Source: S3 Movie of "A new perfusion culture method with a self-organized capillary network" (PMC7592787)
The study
The authors let human umbilical vein endothelial cells (HUVECs) build a capillary-like network in a fibrin/collagen gel in a glass-bottom dish split in two by a glass separator. Lung fibroblasts in a separate gel sit at the dish edge. After about a week both ends of the network are cut open, and a difference in medium level between the two wells is used to try to drive medium through it, without a pump.

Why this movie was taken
It is a check made during the long-term perfusion experiment, filmed at a medium change. It is a single brightfield (grey) view with no fluorescent marker; cell debris already in the culture serves as the tracer. The movie is described as real time, but the frame interval, scale, culture day and position in the dish are not given. No labels or clock are printed; 153 frames, 512 by 512 pixels. The paper does not identify individual structures in this field.

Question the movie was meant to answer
Is there any movement of material within the network during the medium change, and if so, where and in which direction?

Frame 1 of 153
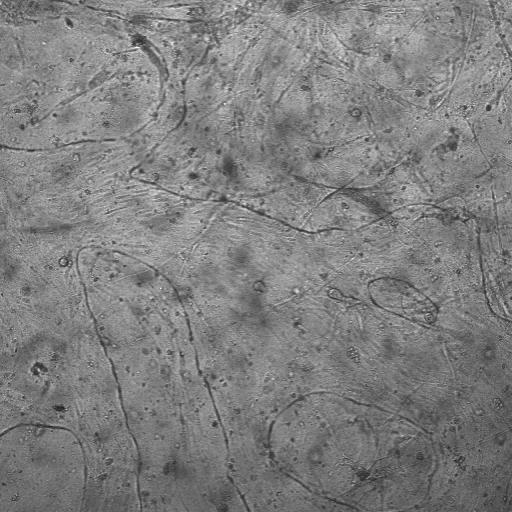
HUVECs have assembled here into what is probably a mature, branched capillary-like network. In this kind of culture, fibroblast-secreted factors support sprouting, and endothelial cells join and hollow out into shared lumens embedded in fibrin/collagen. In brightfield, the thin walls show mainly where they are seen edge-on. The long, smoothly curving dark lines are therefore probably endothelial borders between lumen and gel, and the arches and closed loops probably outline islands of gel that the vessels run around. A single focal plane cannot prove which side of each line is open. The fine streaks between them may be matrix fibres or elongated cells that lie above or below.

Since both ends of the network have been cut, a difference in medium level between the wells should push fluid through any continuous lumen, fastest where resistance is low. Changing the medium alters that pressure difference, so the test is whether debris gets carried along inside the walls while debris trapped in gel stays put.

At this moment the walls look continuous over long stretches, and many granules and rounded bodies, probably dead cells and fragments, lie scattered through the field. Some are out of focus, hence at other depths. Shape suggests possible channels, but one frame cannot show whether they are open or carrying flow.

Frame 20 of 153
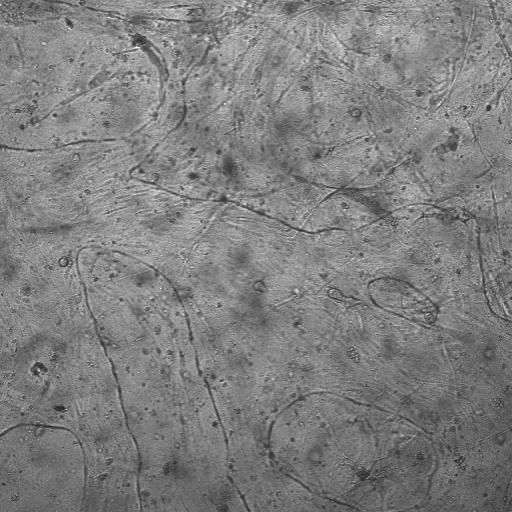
Medium is flowing through the network, and loose debris rides it in the wide space between the long sloping endothelial wall and the arch. Successive granules enter on the oval-loop side and move frame by frame toward the wall's left-hand bend. One enters near frame 9, passes over the top of the large closed ring and reaches the shoulder of the arch by frame 20, covering about 3 to 8% of the field's width per frame. Other granules, already beyond the arch at the start, run away along the narrower channel between the arch's far limb and the neighbouring loop, and more follow by frames 13 to 20.

The walls, loops and large bodies stay put, so the gel is not moving. Directed travel over many frames, with several particles sharing a route, rules out Brownian motion and focus drift. The space below the sloping wall is therefore an open lumen, and the ring and arch outline gel islands that the stream goes around. The difference in medium level is the probable driver, though no pressure is seen here.

The granules above the sloping wall are the same ones in the same places, as expected for debris held in gel or stuck to cells.

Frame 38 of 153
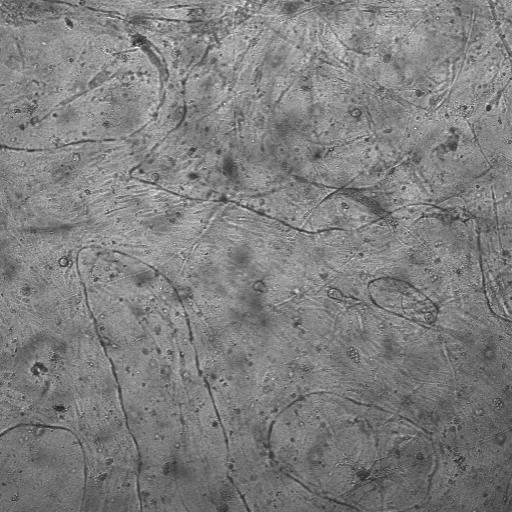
The stream divides around the tip of the arch, and one granule shows the route. Having reached the arch's shoulder, it crosses above the arch top within two frames, swings around the tip and leaves along the channel between the arch's far limb and the neighbouring loop by frame 27. The arch therefore outlines a peninsula of gel, with connected lumen running along its top and down its far side.

The granule is fastest while passing the arch, covering up to nearly a fifth of the field's width in one frame, probably because the lumen narrows there between the arch and the sloping wall. Fluid must speed up where the same flow is squeezed through a smaller section. Fainter granules cross the wide lumen in the same direction after it, so transport does not stop when it leaves.

The walls and loops hold their course, so this flow is not visibly stretching the vessels. Above the sloping wall the fixed granules stay in place.

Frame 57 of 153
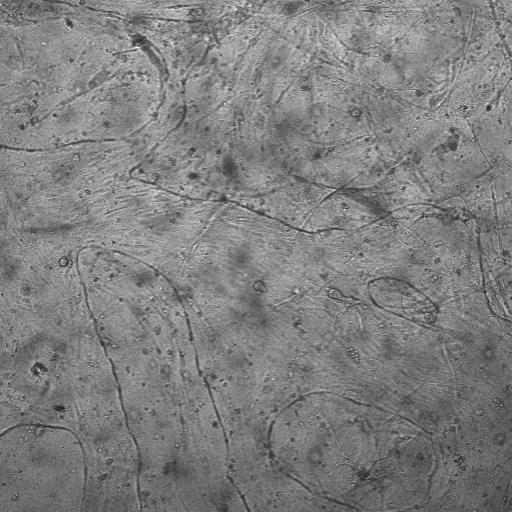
Flow continues in the same direction, and a small granule now marks a second inlet. It comes in along the gap between the upright endothelial wall and the oval loop, turns, and runs below the sloping wall past its left-hand bend to the far edge of the field between frames 38 and 52. Streams from beside the upright wall and from over the large ring therefore join in the wide lumen, as expected of a connected network.

Another small granule slows sharply above the loop beyond the arch, next to a large fixed dark body, and stays there almost still from about frame 45 to 57. That is where the stream must part, some entering the channel beside the arch and some carrying on past the loop. Fluid is slow at such a dividing point, so the granule is probably stalled there, although light sticking to a cell would look similar.

Above the sloping wall, the dark granule beside the large blurred body and the bright speck between the streaks were already there and have not changed. They are fixed debris and say nothing about flow.

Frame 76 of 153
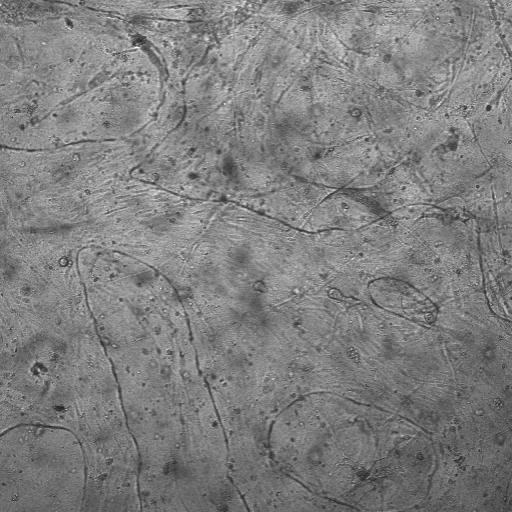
The perfused lumen carries another tracer around the oval loop. From about frame 65 a granule approaches the loop, curves along the loop's upper edge without entering it, and then travels below the sloping wall to about level with the arch's shoulder by frame 76. That detour is what fluid does around a solid obstacle, so the oval most likely encloses a pillar of gel or cells standing in the lumen.

The granule that had stalled above the loop beyond the arch moves again, first drifting slightly and then slipping slowly away past that loop around frames 63 to 67. It was therefore not permanently stuck, which favours a slow zone where the stream divides over firm attachment.

Few tracers are in view for much of this interval. Sparse debris need not mean weaker flow, because the granules that do appear keep the same direction and move at similar speed. Endothelial borders and the debris above the sloping wall remain fixed.

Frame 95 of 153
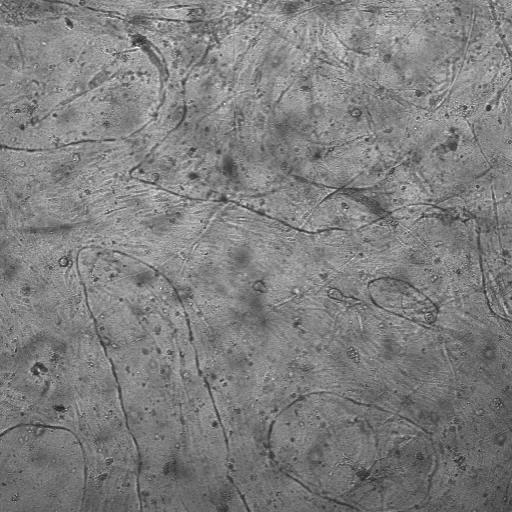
The flow shows a speed difference across the lumen, as expected of smooth laminar flow between endothelial walls. One granule hugs the upright wall from frame 84, then follows its bend closely, covering only about 2% of the field's width per frame through most of it. Around frame 93 another body enters farther from any wall and moves about four to five times faster, at nearly a tenth of the field per frame. Friction at the walls slows the fluid beside them, while the middle of the lumen runs freely.

The wall-hugging granule does not stop or stick, so it is carried rather than tethered. Its curved course traces the inner face of that endothelial border and puts the open lumen on the side of the oval loop.

The preceding granule leaves past the wall's left-hand bend by frame 78, keeping the same direction. Above the sloping wall, the faint rounded body near the second oblique border was present before and has not moved or changed contrast, so it is fixed material rather than a new arrival.

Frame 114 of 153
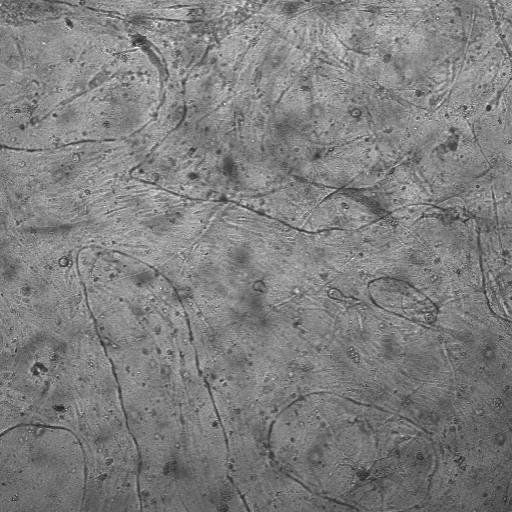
Flow is now at its easiest to see, because several bodies cross the lumen together on parallel routes. The faster one in the middle of the lumen passes below the oval loop, crosses between the sloping wall and the arch, and has passed most of the way across the network by frame 102. A second follows almost the same course from frame 106 and reaches the far side by 114, only eight frames after it came into view.

The slow granule keeps to its lane beside the sloping wall, passes the left-hand bend and continues under the next wall segment. It crosses the mouth of the branch that opens at that bend without turning in. That branch may carry little flow, be closed farther on, or lie at another depth, although one granule in a wall lane cannot settle this.

Particles keep their lanes and do not overtake through mixing, which fits smooth laminar transport. The rounded bodies and granules above the sloping wall remain in place, including the faint body near the second oblique border.

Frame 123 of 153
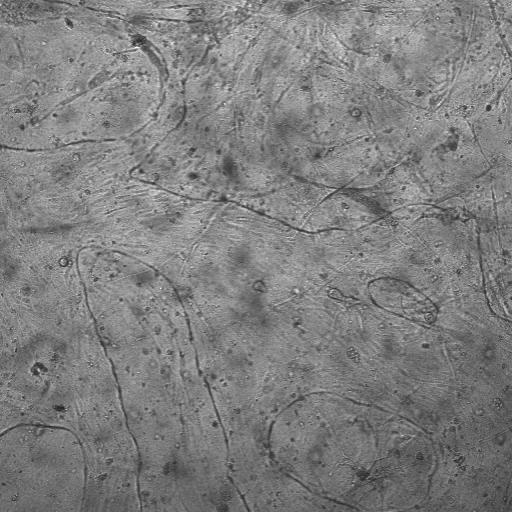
The same stream continues, and tracers repeat earlier routes. The slow wall-lane granule leaves past the left-hand bend by frame 117, while a second takes its place beside the upright wall and rounds the same bend at the same slow pace, a few percent of the field's width per frame. Two particles following one path at one speed, some thirty frames apart, show a steady flow pattern rather than a single pulse.

The dark body below the oval loop has just arrived. It came into view one frame earlier near the field's edge and has already moved about a tenth of the field's width, in the fast middle of the lumen. Faint smaller granules also cross between the sloping wall and the arch.

Above the sloping wall, the bright speck between the streaks and the granule near the left-hand bend are still there, so I see no loss of debris on that side. The walls and islands hold their form, which means the flow is not visibly widening the vessel on this short scale.

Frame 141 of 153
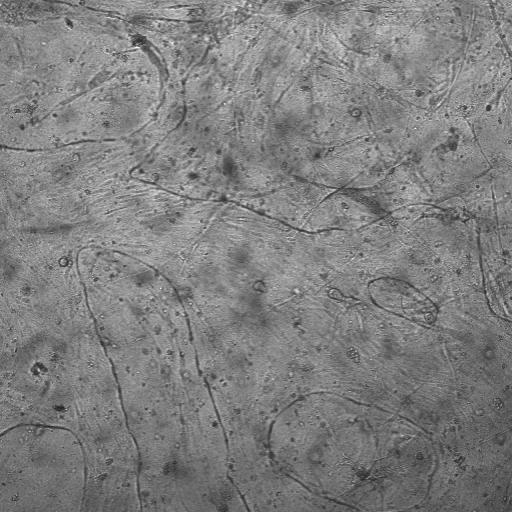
A dark body now shows the main route across the network in a single run. From below the oval loop at frame 123 it passes below the small loop, crosses between the sloping wall and the arch, and reaches the far side at frame 129. It covers about a tenth of the field's width per frame in the wide lumen and up to a quarter where the passage narrows above the arch. Each step lies ahead of the last, so these sightings are one particle carried by flow, probably driven by the difference in medium level.

The wall-lane granule follows the sloping wall more slowly and is nearly out of view by frame 141. A third granule enters below the oval loop near frame 130 and skirts the large ring without crossing its outline. Loop, ring and arch therefore stand as gel islands in a shared lumen, with streams dividing and rejoining around them. The fixed streaks across the lumen are probably on its floor or roof, because debris passes over them undisturbed.

The faint rounded body near the second oblique border stays as it was.

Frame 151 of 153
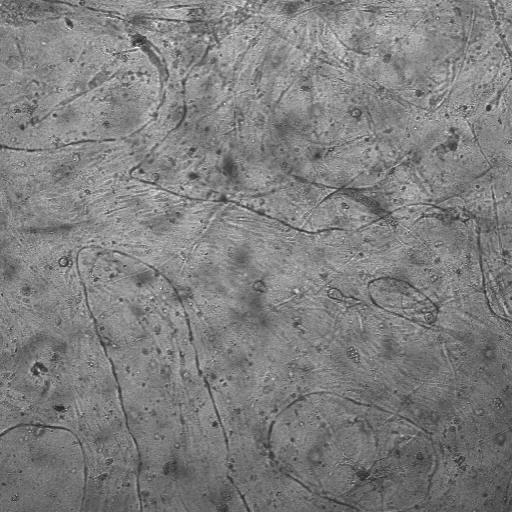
Flow slows locally where the lumen opens between the large ring and the arch, and one granule reports it step by step. It rounds the top of the ring, drops to less than half its earlier pace near frame 145, about 2% of the field's width per frame, and then speeds up again as it bends toward the arch's shoulder. It does not enter the gap between ring and arch. I see no tracer enter that gap, so it may carry little flow, be closed farther along, or simply be missed by sparse debris.

Slowing at a side opening is expected, because the stream spreads into the wider space and the corner is sheltered. The granule recovers speed once it rejoins the main stream, so the drop is local and the whole network has not lost its driving pressure.

Near the end, new granules enter between the upright wall and the oval loop, in the same direction as before. Endothelial borders and the faint rounded body above the sloping wall remain fixed.

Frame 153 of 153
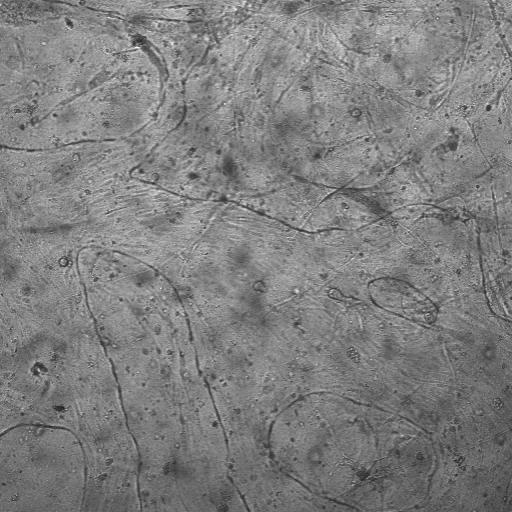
The network is still perfused when the movie ends. In the last two steps the granule near the arch's shoulder moves on along the arch, gaining speed as it joins the stream toward the arch top. Two more granules are rounding the oval loop: one slides along the loop's upper edge and the other runs a little farther out, between the loop and the upright wall. All move toward the wall's left-hand bend, the direction seen throughout.

The two granules at the oval again bend around it, which supports a gel or cell pillar standing in an open lumen. Meanwhile the endothelial walls, islands and large bodies have not shifted, so this is transport within the vessel rather than movement of the gel.

The flow has kept its direction to the last frame. That fits a lasting pressure difference between the wells better than a brief disturbance from adding medium, although the levels themselves are not seen. Without a scale or frame interval I can give the route and relative speeds, but not a true velocity.

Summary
HUVECs have built a connected, perfused lumen here, and debris shows medium flowing through it from frame 1 to 153. The open space lies below the long sloping wall and runs between that wall, the oval loop, the large ring and the arch. Granules enter beside the upright wall and past the ring, pass around the oval, and move toward the wall's left-hand bend. Beyond the arch top some carry on along the next wall, while others turn into the channel beside the arch's far limb. The clearest single runs are at frames 9–27, 93–114 and 122–129.

Particles within a narrow lane of the sloping wall move about 3 to 4% of the field's width per frame, and those nearer mid-lumen about 8%, with faster passage where the lumen narrows at the arch. That gradient fits laminar flow. Walls, islands and large bodies stay fixed, so neither the gel nor the vessel visibly moves. The small debris above the sloping wall is also fixed.

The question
Yes. Debris is carried within the network, in the lumen below the sloping wall, from the oval-loop side toward the left-hand bend and into the channel beyond the arch. The direction does not reverse. Tracers follow shared curved routes over many frames and bend around islands, which Brownian motion or focus drift would not produce. I saw no tracer enter the large ring, the oval, the gap between ring and arch, or the branch opening at the left-hand bend. Sparse debris means those two side passages could still carry slow flow. The pressure difference between the wells is the likely driver, but it is not recorded. Without scale or frame interval, true speed is unknown.

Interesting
1. The oval, with a smaller loop beside it, behaves as an obstacle: granules slide around its edge at frames 68–73 and 151–153. It may be a gel pillar left where vessels fused, or formed by splitting of one vessel (intussusception). The movie cannot tell these apart. Confocal stacks with CD31 and collagen IV, plus earlier time-lapse, would.

2. Fine streaks across the lumen run nearly parallel to the local flow, typically within about 10 degrees, and stay still while debris passes over them. They could be endothelial cells aligned on the floor or roof, or matrix pulled taut. Endothelial cells are known to align with flow, but whether flow caused this is a guess. Actin and VE-cadherin staining in perfused and static cultures would test it.

3. A small granule stalls above the loop beyond the arch from about frame 45 to 63 and then slips away. It probably sat where the stream divides and fluid is almost still. Such low-shear points could be where debris or circulating cells first lodge. Dense tracer beads would map them.

4. One large, very blurred shadow above the sloping wall drifts steadily, more than twenty times slower than typical tracers, from near the second oblique border toward the steep streaks. It is probably a body far out of focus, in medium over the gel or in another, deeper lumen. Imaging at several depths would tell which.

